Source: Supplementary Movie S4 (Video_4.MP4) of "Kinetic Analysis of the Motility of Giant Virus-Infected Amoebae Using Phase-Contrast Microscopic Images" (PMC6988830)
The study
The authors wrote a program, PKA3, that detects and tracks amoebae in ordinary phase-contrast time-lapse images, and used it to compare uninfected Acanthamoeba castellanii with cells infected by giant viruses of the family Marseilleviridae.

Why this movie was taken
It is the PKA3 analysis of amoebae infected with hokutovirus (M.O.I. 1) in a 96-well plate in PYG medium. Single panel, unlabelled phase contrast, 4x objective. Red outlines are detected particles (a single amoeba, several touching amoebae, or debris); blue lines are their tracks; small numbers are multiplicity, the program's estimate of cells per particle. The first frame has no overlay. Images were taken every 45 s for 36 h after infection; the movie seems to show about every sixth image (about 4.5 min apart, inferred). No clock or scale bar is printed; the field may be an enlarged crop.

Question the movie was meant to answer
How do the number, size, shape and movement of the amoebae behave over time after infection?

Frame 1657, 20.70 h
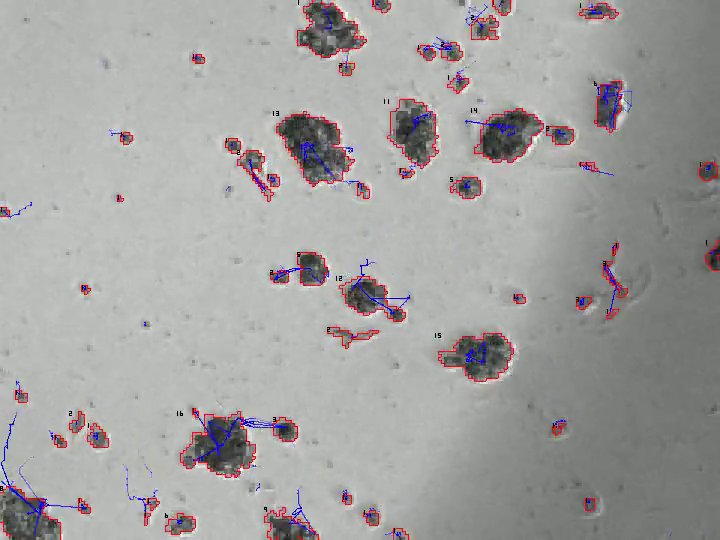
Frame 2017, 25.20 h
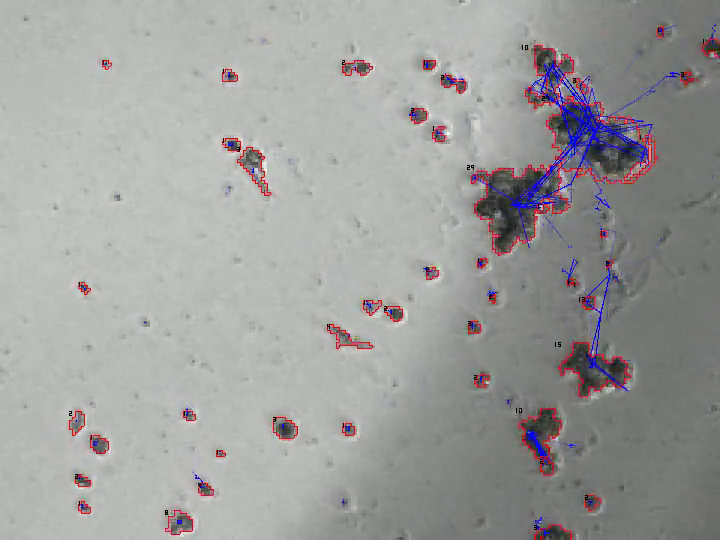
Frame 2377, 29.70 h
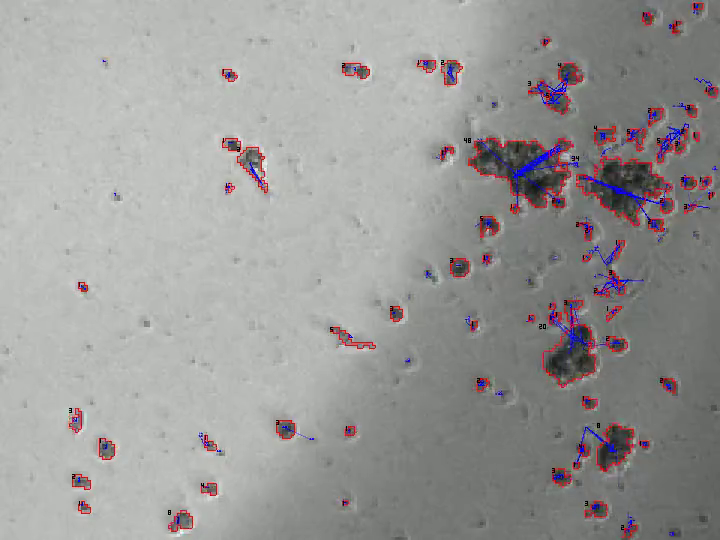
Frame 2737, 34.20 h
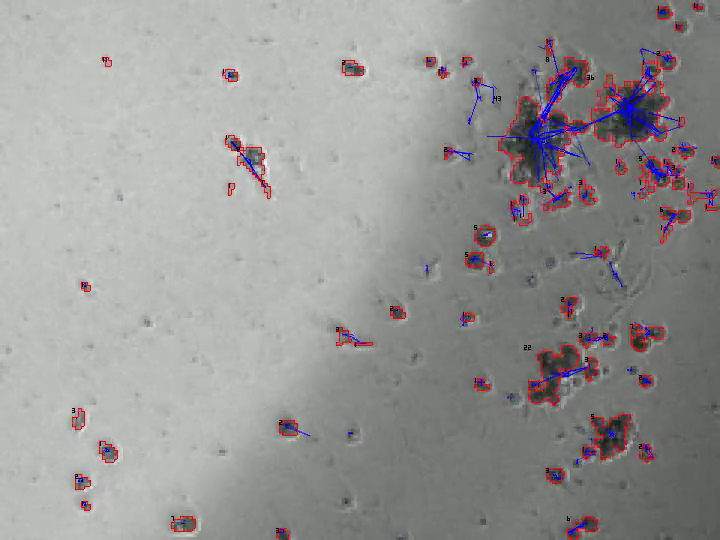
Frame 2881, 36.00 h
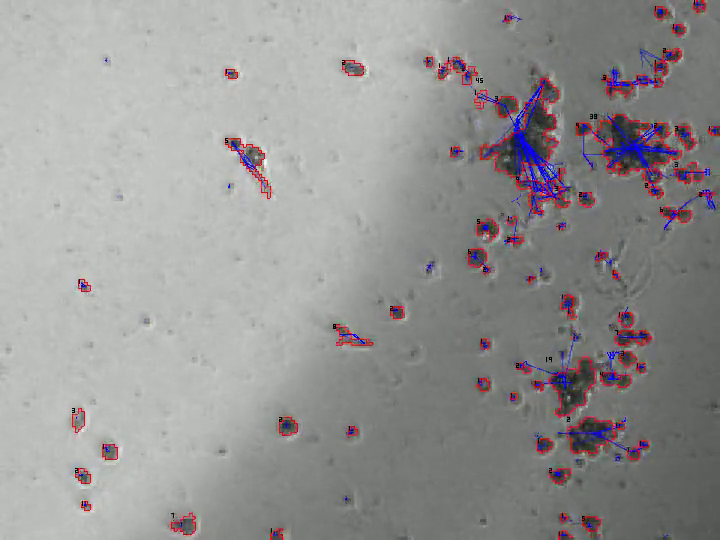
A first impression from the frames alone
A large clump moves off by a large part of its own width and leaves cells at its former trailing edge, while neighbouring cells stay put. Seen: between 27.76 and 28.80 h the largest clump shifts away from the lower clumps. A round body at its lower edge at 27.76 h stays almost in place and stands alone at 28.80 h, with another just behind the clump. The lower clumps do not make the same move and the isolated cells stay fixed. Inference: a uniform current does not explain this well. The clump may be towed by motile members while gripping members are left behind, or local flow may act on a tall body. The notes describe this period mostly as rearrangement in place.

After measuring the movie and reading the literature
Virus-induced amoeba clump moves past stationary rounded cells
About 28 hours after virus infection, one clump of amoebae shifted about its own width (roughly 98 micrometres) in about an hour while most rounded cells nearby stayed still, and the cell it seemed to leave behind had probably been sitting at nearly that spot already.

What cannot be tested comes first: there are no tracer beads, inhibitors or high-magnification images, and only one hokutovirus well. The cause of the movement is therefore inferred.

Amoebae infected with hokutovirus gather into clumps called bunches. The first reader saw the largest bunch move off at about 28 h and leave round cells at its old edge. The movement is real. Video_1 shows the same well without overlays. The bunch centre moved 25.8 pixels, about 98 micrometres or one bunch width, in 67 minutes, in a frame whose bright-zone texture shifted no more than 0.05 pixel. It was not alone: in the same window 6 of 9 trackable bunches moved more than half a width, while 81 of 103 continuously trackable single particles moved less than 2 pixels. That single-cell sample favours still cells, because fast ones are lost by the linker. One lower bunch moved 0.62 widths, so 'lower clumps stay put' is only partly true.

The 'left behind' claim came out mostly against the reader. A similar round body stood beside the bunch in frames 2061-2131 and again at 2176-2186, before the move. Across the well, 85 of 261 newly seen still cells lay where a bunch had just been, above the 15-16% of controls, but 71 of those 85 sites already had a cell earlier. Bunches mainly pass over and uncover fixed cells. At most 14 of 85 could be true losses. The second body, appearing about frame 2256, is undecided.

On cause, adjacent bunches moved in opposite directions, and seven singles near the bunch moved on average 0.9 pixel along its path. One uniform current is therefore unlikely. Against this reading, 7 of 9 bunches had a leftward component, singles drifted slightly outward at 21-30 h, and the paper's Fig. 5B shows some direction bias persisting late. Slow local flow is not excluded. Pulling by unrounded members fits the lobed, changing outline but is not resolved.

The source paper reports early biased movement, bunch formation and dissolution, not this late displacement. Supplementary Figures S1 and S2 could not be viewed. The same group's 2021 paper, PMC7966940, already states that hokutovirus bunches move prominently, apparently using non-rounded cells. What remains is a measurement in one well: bunches still travel when most trackable singles do not. Uninfected and kyotovirus movies had no comparable bunches in the frames viewed.

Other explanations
1. Local or slow flow near the shade or meniscus edge acting on tall, weakly attached clumps, ~20%: FOR, shading edges shift during the movie; small outward drift of singles and clumps at 21-27 h; 7 of 9 clumps leftward in the window; neighbours shared direction at 15-21 h (cos 0.49, n=44). AGAINST, adjacent clumps opposed, 7 nearby singles barely shared the direction (mean 0.9 px), the outline changes shape. Not excluded. 
2. One uniform current, ~2%: AGAINST, opposed neighbours and mostly still singles. 
3. Contraction or bridging between the two largest clumps, ~8% as sole cause: FOR, apparent bridge at f2001, gap 69 to 35 px. AGAINST, the main clump's first shift is mostly upward, not towards its neighbour. 
4. Reshaping or segmentation error, ~5%: FOR, outlines irregular, centroid of the upper lower-clump swings by up to 16 px. AGAINST, the clump visibly clears its old lower area in raw frames. 
5. Stage drift: rejected in the patch that registered. 
For the cells at the edge: uncovered pre-existing cell (favoured for the first body; 71 of 85 well-wide) versus member left behind (at most 14 of 85; second body undecided).

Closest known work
PMC7966940 (opened), nearest: same group, hokutovirus, 45 s imaging, same program. Says 'prominent movement of bunches' and that developing bunches 'appear to move using non-rounded cells and capture healthy amoeba cells'; bunches later collapse. Same phenomenon and explanation. Left as new: only a count and size of late movement relative to still singles in one well, and the finding that most apparent 'left' cells were already there. 
PMC6336878 (opened as passages): tupanvirus bunches bind and carry uninfected amoebae; no clump tracking in those passages. 
PMC6543897 (opened as passages): hokutovirus bunches contain normal and infected cells. 
PMC8552732 (opened as passages): later kinetic study that excludes hokutovirus aggregates. 
PMC8759663 (abstract only): moving and merging bacterial aggregates.

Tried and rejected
Fresh deposition of the lower body: came out against. Left-behind as a general rule: the 85 of 261 excess (14.8% random-time and 16.2% shifted-site controls) is mostly uncovering, 71 of 85. Uniform current: rejected; weak shared drift not rejected. Radial drift by epoch: sign changes between epochs and clump values are noisy before 21 h. Stage drift: rejected with one patch; the other failed. Late slowing of clumps rests on few windows (13 at 21-24 h, 18 at 33-36 h). Not run: beads, inhibitor, high magnification, independent wells.

